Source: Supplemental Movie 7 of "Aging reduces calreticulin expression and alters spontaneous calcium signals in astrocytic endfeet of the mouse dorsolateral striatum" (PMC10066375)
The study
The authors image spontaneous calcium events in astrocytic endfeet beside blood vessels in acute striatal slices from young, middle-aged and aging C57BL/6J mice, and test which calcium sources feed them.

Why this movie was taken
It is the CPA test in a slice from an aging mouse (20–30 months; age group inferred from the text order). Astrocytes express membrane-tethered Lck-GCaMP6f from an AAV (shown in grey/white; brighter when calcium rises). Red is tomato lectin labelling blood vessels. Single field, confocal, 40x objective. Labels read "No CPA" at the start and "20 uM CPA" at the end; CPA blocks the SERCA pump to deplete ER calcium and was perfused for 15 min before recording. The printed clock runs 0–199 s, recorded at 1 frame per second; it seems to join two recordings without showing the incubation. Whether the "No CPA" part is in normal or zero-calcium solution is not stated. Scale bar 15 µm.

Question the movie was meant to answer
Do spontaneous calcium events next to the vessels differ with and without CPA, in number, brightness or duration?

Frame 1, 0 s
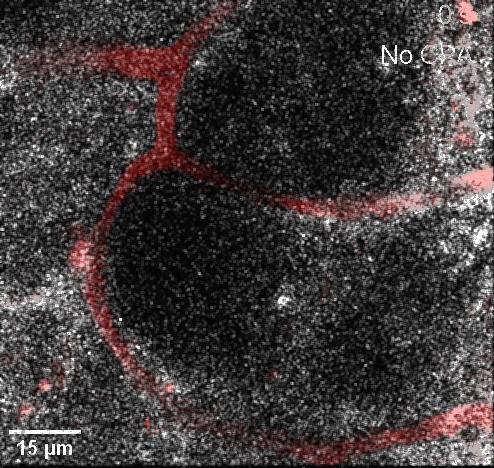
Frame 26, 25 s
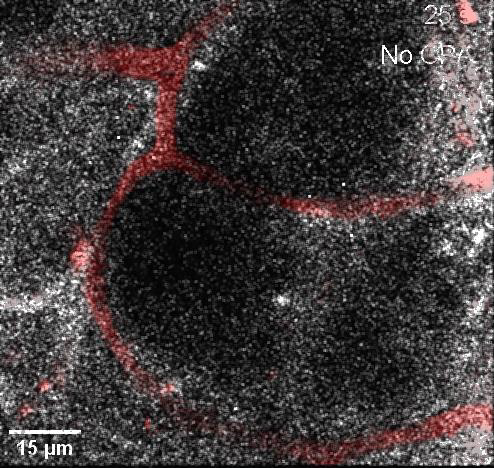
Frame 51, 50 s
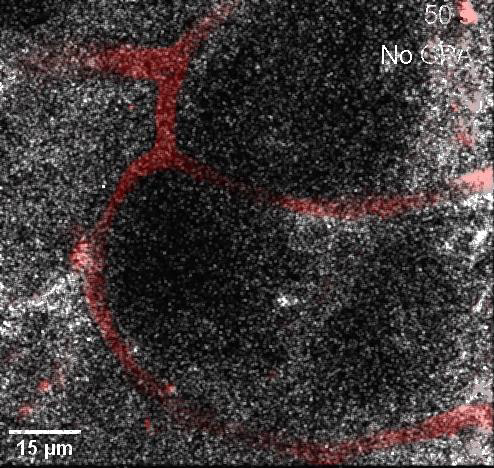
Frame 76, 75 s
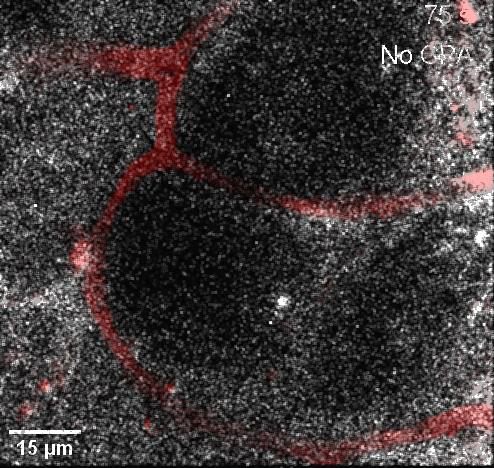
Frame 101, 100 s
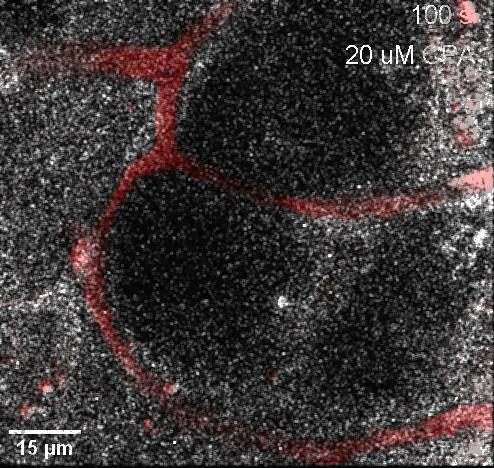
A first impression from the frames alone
The bright arm at the vessel under CPA may be the baseline signal over the lectin bulge, displaced relative to a still lectin picture. Seen: before CPA the bulge looks pale, so Lck-GCaMP-channel signal overlaps lectin there. From frame 102 the bulge is plain lectin, and a bright arm lies just beside it. The compact neuropil spot moves in a similar direction by about 3.7 µm, and shifting the bulge signal by that vector lands close to the top of the arm. Inference: part of this 'new' arm is probably an existing object, which weakens the reading of raised resting calcium there and of an astrocyte arm contacting the bulge. The arm also changes least during the late event. If the object is broad-spectrum, it could be lipofuscin in an aged perivascular cell; a calcium-rich endfoot lying on the bulge is the alternative.

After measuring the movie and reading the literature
Bright vessel arm is an old object, displaced
The bright astrocyte arm that seems to appear beside the blood vessel after the drug was already there, lying over the vessel; the tissue moved about 4-5 µm between two recordings while one still vessel picture was laid over both, although the arm is also about 1.5 times brighter than before.

What cannot be settled comes first: with a frozen vessel picture, one focal plane and no far-red channel, the movie cannot separate calcium from focus, identify the bright object, or prove contact.

Endfoot imaging depends on knowing where the vessel wall lies relative to the astrocyte. Here that relation breaks at the join. The red lectin layer is one photograph laid over both recordings: it varies by about half a grey level while GCaMP at the same pixels varies by more than 20, and it does not shift. The GCaMP layer does, by a median of (-16,+7.5) px or 3.7 µm, and about 4.6 µm at the left-hand astrocyte, with slight stretching across the field.

The pale bulge at baseline is a compact GCaMP-channel object lying over the lectin. Searched across the whole CPA field, its template is best matched at (-21,+10) px, 0.957, against 0.792 at the next site and 0.06 unshifted. The attached process and sheath move by nearly the same vector. So the arm beside the bulge is that same object, and its separation from the vessel is an overlay artefact.

The inference needs trimming. Displacement accounts for about 42% of the apparent gain at the arm. After registration, three of five ROIs on the structure remain 1.4-1.5 times brighter, in 98 of 98 CPA frames, while the left arm and junction hardly change and neuropil dims. This could be raised resting calcium or a changed focal plane. Against a general drug effect, no tile of comparable gain appears among 261 in the three other CPA movies. Contact is not weakened either: at baseline, where the still fits better, the object overlies the bulge in projection.

The object does change least in the late event, 4.8% against 20-38% in the other four ROIs, but 12-14% of its samples are clipped. It weakly follows the arm (r 0.49, slope 0.11), which calcium or neighbour blur could give. Lipofuscin remains possible, though one study finds none in pericytes. I favour an endfoot or perivascular soma.

The lectin is frozen in five of five other movies. Displacement occurs in three of three other CPA movies, up to 6.4 µm, and in neither of two zero-calcium movies. Fig. 4 shows traces, not this field, and the imaging Methods mention no registration. Fluctuations fall in 41 of 43 active tiles whether or not the field is registered, so the paper's loss of events here is not made by the shift. Field distortion is a known problem (PatchWarp). The value is a caution: vessel distances and resting brightness should not be read across the join.

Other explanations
1. A new arm at a new site, no displacement: under 2%. Against: whole-field best match 0.957 at the shifted site, 0.792 elsewhere, 0.06 unshifted.
2. The vessel moved and the astrocyte stayed: excluded. The red layer is the same image; distant neuropil moved in GCaMP.
3. Display gain alone: about 5%. Noise against mean is similar in both halves (26.7 versus 28.4 at mean 45) and the gain is local. Dark areas fell, so a small offset or scaling change is possible. The paper says settings were constant.
4. Lipofuscin or another broad-spectrum body: about 20-25%. For: nearly steady, compact, aged tissue, red and grey overlap, smallest late change. Against: its detrended signal follows the down arm (r 0.49 at baseline; 95th percentile 0.40 in patches elsewhere, 0.24 for circular shifts), but slope is only 0.11, which neighbour blur could give. Under CPA r 0.56 against 0.42 and 0.40. The red may simply be lectin. PMC10067636 reports no autofluorescence in PDGFR-beta pericytes but finds it in endothelium and glia.
5. Astrocyte endfoot or perivascular soma with high resting Lck-GCaMP: about 60%. For: continuous in projection with a process and a sheath line that oscillates with the left arm (r 0.75).
Rivals 4 and 5 concern what the object is, and both are compatible with displacement.

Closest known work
Nearest: PMC9142688 PatchWarp (opened, passages): slow non-uniform distortion and focal drift in calcium imaging and its correction. Same class of problem; differs in being in vivo two-photon, without a frozen second channel. What is left as new is only the notice that it affects these published movies.
PMC10066375 (opened): the source; displacement and resting level not described in what was read.
PMC8021869 (opened, passages): 20 µM CPA and store-operated entry in olfactory bulb slice astrocytes; notes that slight tissue movement shifts the baseline. A possible route for a real resting rise, shown there on calcium readdition; no endfeet.
PMC10067636 (opened, passages): age-related autofluorescence in glia and endothelium, not pericytes.
PMC10624656 (not opened, abstract only): lipofuscin-like signal in microglia.

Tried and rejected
Slow drift within halves: object centroid moves about 2 px in baseline and under 1 px in CPA, so the move is at the join. Whole-movie gain as sole cause rejected. Brightening as a general CPA effect: not seen, 0 of 261 tiles in three other CPA movies. Whether displacement fakes the loss of events: of 43 active baseline tiles, 41 fluctuate less under CPA with registration and 41 without; median peak-to-trough 46% -> 16% registered, 18% unregistered. Tiles were chosen for baseline activity, so regression to the mean exaggerates the fall, but registration makes almost no difference. Focus versus calcium not separable. Two-colour lipofuscin test inconclusive: lectin and autofluorescence are confounded at the bulge. My first estimate of the late event used the whole CPA epoch (7.3% vs 30.8%); replaced by the windowed values in a check.

